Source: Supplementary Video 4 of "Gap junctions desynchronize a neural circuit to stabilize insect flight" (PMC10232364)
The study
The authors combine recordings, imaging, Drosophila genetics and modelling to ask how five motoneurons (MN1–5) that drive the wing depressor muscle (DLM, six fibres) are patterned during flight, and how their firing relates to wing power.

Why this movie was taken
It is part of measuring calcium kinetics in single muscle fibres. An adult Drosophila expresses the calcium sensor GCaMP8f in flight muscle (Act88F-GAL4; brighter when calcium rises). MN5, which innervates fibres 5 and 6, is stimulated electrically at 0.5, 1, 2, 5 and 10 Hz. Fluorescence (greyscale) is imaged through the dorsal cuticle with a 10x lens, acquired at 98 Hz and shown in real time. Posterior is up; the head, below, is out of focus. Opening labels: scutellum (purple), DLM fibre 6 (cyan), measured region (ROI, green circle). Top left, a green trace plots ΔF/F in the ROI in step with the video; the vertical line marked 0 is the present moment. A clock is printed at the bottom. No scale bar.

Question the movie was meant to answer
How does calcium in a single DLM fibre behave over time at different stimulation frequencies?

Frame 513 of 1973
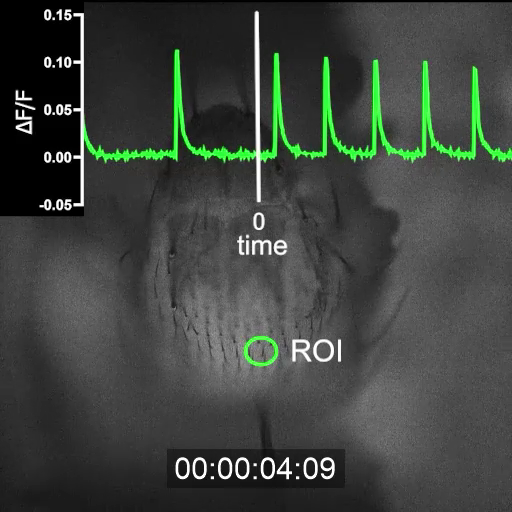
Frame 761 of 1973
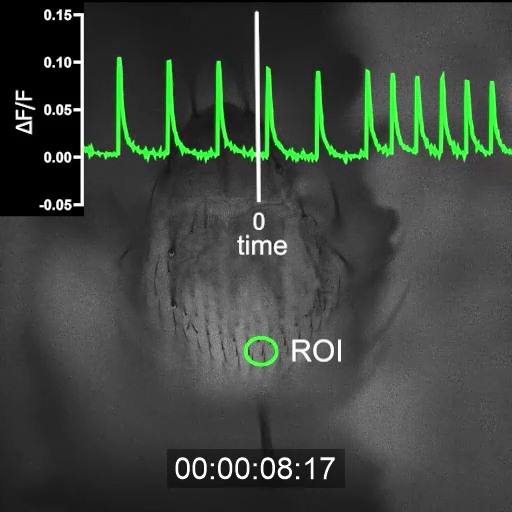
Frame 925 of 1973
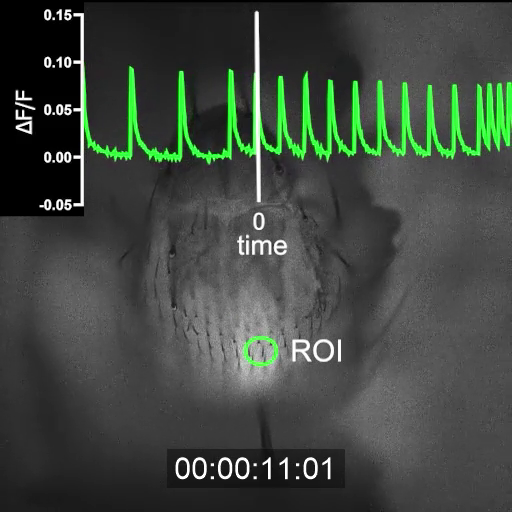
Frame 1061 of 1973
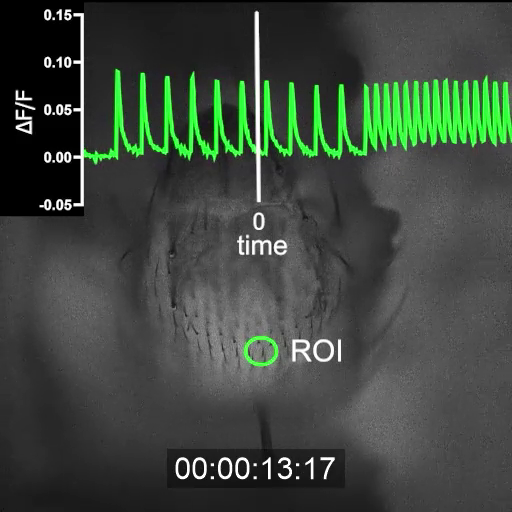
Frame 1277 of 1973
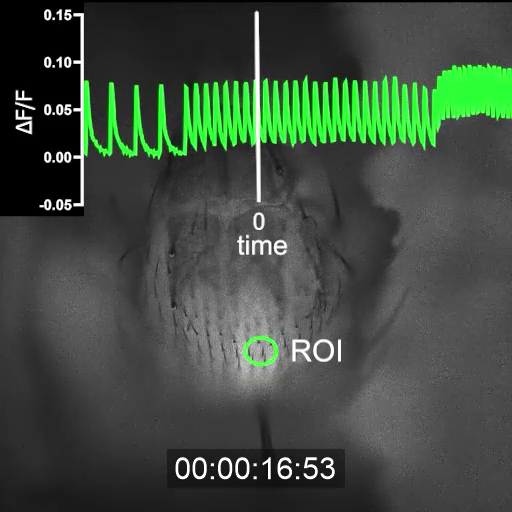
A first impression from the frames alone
Loss of transient height follows elapsed time about as well as spike number. Seen: peaks fall from about 0.109 (4.5 s) to about 0.09 (10.5 s) over six 1 Hz intervals, then to about 0.076 (15 s) over roughly nine 2 Hz intervals. That is about 0.003 per second in both trains, so the loss per spike roughly halves when the rate doubles. Inference: simple use-dependent depression should deepen faster when the rate doubles, unless it is already nearing its plateau. A time-dependent cause (sensor bleaching or photoswitching, slow focus drift, run-down of the preparation) therefore deserves more weight than my summary gave it. The stable resting glow does not exclude bleaching, because a single-spike ΔF/F of only 0.11 may mean that much of the resting light is cuticle or other background rather than sensor. Against a purely time-based cause, the first two peaks are equal and most of the 5 Hz train holds steady.

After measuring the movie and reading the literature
Cause of fading muscle calcium signals stays undecided
In one flight muscle fibre of one fly, nerve-triggered calcium flashes lost about a third of their height in 15 seconds, and this single rising-rate recording cannot tell whether the loss follows elapsed time or a pulse-driven effect that levels off.

A motoneuron spike opens a brief calcium signal in its flight muscle fibre. Does the shrinking of that signal follow the number of spikes, or just the passing of time? This is one fibre in one fly, driven once through rising rates, with no recovery pulse. The decisive tests are missing.

The shrinking is real. Peaks fall from 0.109 to 0.071 in 15 s over 18 spikes. Raw pixels in three areas of the fibre fall too, when fitted with a common shape that does not depend on where the camera caught the peak. The fly hardly moves and stays equally sharp.

The first reader's arithmetic holds: 0.0031±0.0004 lost per second at 1 Hz and 0.0036±0.0005 at 2 Hz, so loss per spike nearly halves.

Within those 18 spikes, a spike count that levels off fits best, by about 6 AICc units. Loss is slow at 0.5 Hz, though only three peaks show it, and it slows within the 2 Hz train. I first took the level 5 Hz peaks as proof against a clock. A further test went against me. Once leftover calcium from earlier spikes is added in, a single 26-second time constant describes all five trains (RMSE 0.0042), better than a saturating count (0.0051) and far better than a plain count (0.0085). At 5 Hz the rise per spike still drifts down (-1.3±0.6% per second), and raw pixels fall as well, by an amount that aliasing makes uncertain. In pixels, elapsed time and saturating count are nearly tied, and plain count is worst in all three areas.

Bleaching specifically is strained. The reader is right that much of the resting light is background: the displayed ROI level of 114 stands on an F0 of about 600 display levels (linear display assumed). But resting glow changed by under one level, so sensor would have to supply about 1% or less of it and brighten more than tenfold per spike. That cannot be excluded.

I therefore put a saturating activity-linked decrement at about 42%, time-based run-down at 33%, bleaching at 10%. The step that weakens is untested.

The source plots this trace in Fig. 4c and, in the passages found, discusses only discreteness and summation. The nearest other papers opened report calcium rising with spike rate and upstream habituation. What is new is a measured caveat, not a mechanism, and interest is low.

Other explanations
1. Slow time-based run-down of preparation or stimulus effectiveness, about 33%. FOR: equal loss per second at 1 and 2 Hz; single 26 s time constant fits all trains. AGAINST: weak loss at 0.5 Hz; level 5 Hz peaks unless summation offsets it, which the joint fit allows only roughly (5 Hz RMSE 0.0046).
2. Bleaching or photoswitching of sensor, about 10%. FOR: same time evidence; and the reader is right that resting glow is mostly not sensor: 1 unit ΔF/F is about 600 display levels (598, 592, 605) while the ROI shows only 114, so if display is linear the dark corner has about 89% of the ROI's light (inference). AGAINST: resting ROI changed 114.8 to 114.1 only (slope during 0.5-1 Hz -0.10±0.09 levels/s). A 35% sensor loss then needs sensor light of about 2-6 levels, 0.4-1% of F0, and each spike brightening sensor more than about tenfold, or a compensating rise. Strained, not excluded.
3. Focus or position drift, about 4%. AGAINST: at most 0.12 px, sharpness unchanged, and three areas of the fibre fall together, though scattered light makes them not independent.
4. Sampling or plotting artefact, about 2%. AGAINST: 98 Hz phase could hide at most about 12% of a peak (inference); pixel fit shows the loss.
5. Mixture, including sensor non-linearity, about 9%. FOR: adding compression improves both laws.

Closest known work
Nearest: PMC10232364 (source, opened), which plots the same trace in Fig. 4c. What is left as new is only the rate-by-rate measurement and the time-against-count comparison. 
PMC5263198 (review, opened at passages): calcium in these muscles rises linearly about twofold with spike rate; same muscles, but no loss per spike in the passages read; the primary study (Gordon and Dickinson 2006) was not opened. 
PMC8805199 (opened at passages): DLM responses to repeated 1, 2 and 5 Hz brain stimulation habituate, an upstream effect reversed by an air puff; different stimulus site and all-or-none readout. 
PMC10060165 (jGCaMP8, opened at passages): bleaching similar to jGCaMP7f; near-linear to ten spikes in neurons; no flight muscle in passages read. 
PMC13722416 and PMC11828482, opened at passages: no flight-muscle calcium decline found. 
PMC12559981 (abstract only): tetanic stimulation lowers quantal content for minutes at the fly NMJ.

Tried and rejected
My earlier claim that the decline stops at 5 Hz and so excludes a clock: withdrawn after checks. First pixel fit with onsets taken from the trace failed (RMS 9.7) because image lags trace by about 0.09 s; free lag and period gave 1.1. Area under transients was too coarse at 15 Hz sampling. Pixel slopes at 5 Hz depend on a period near a multiple of the frame interval (ROI -9.5, lower area -3.6 %/s), so their size is not trusted. Trace-to-pixel correlation at 5 and 10 Hz failed through aliasing; gain was checked on maxima only. Boxes contaminated by overlays were not used: scutellum throughout, lower fibre before 0.8 s. Pulses at 10 Hz were not resolved one by one; envelopes were used.

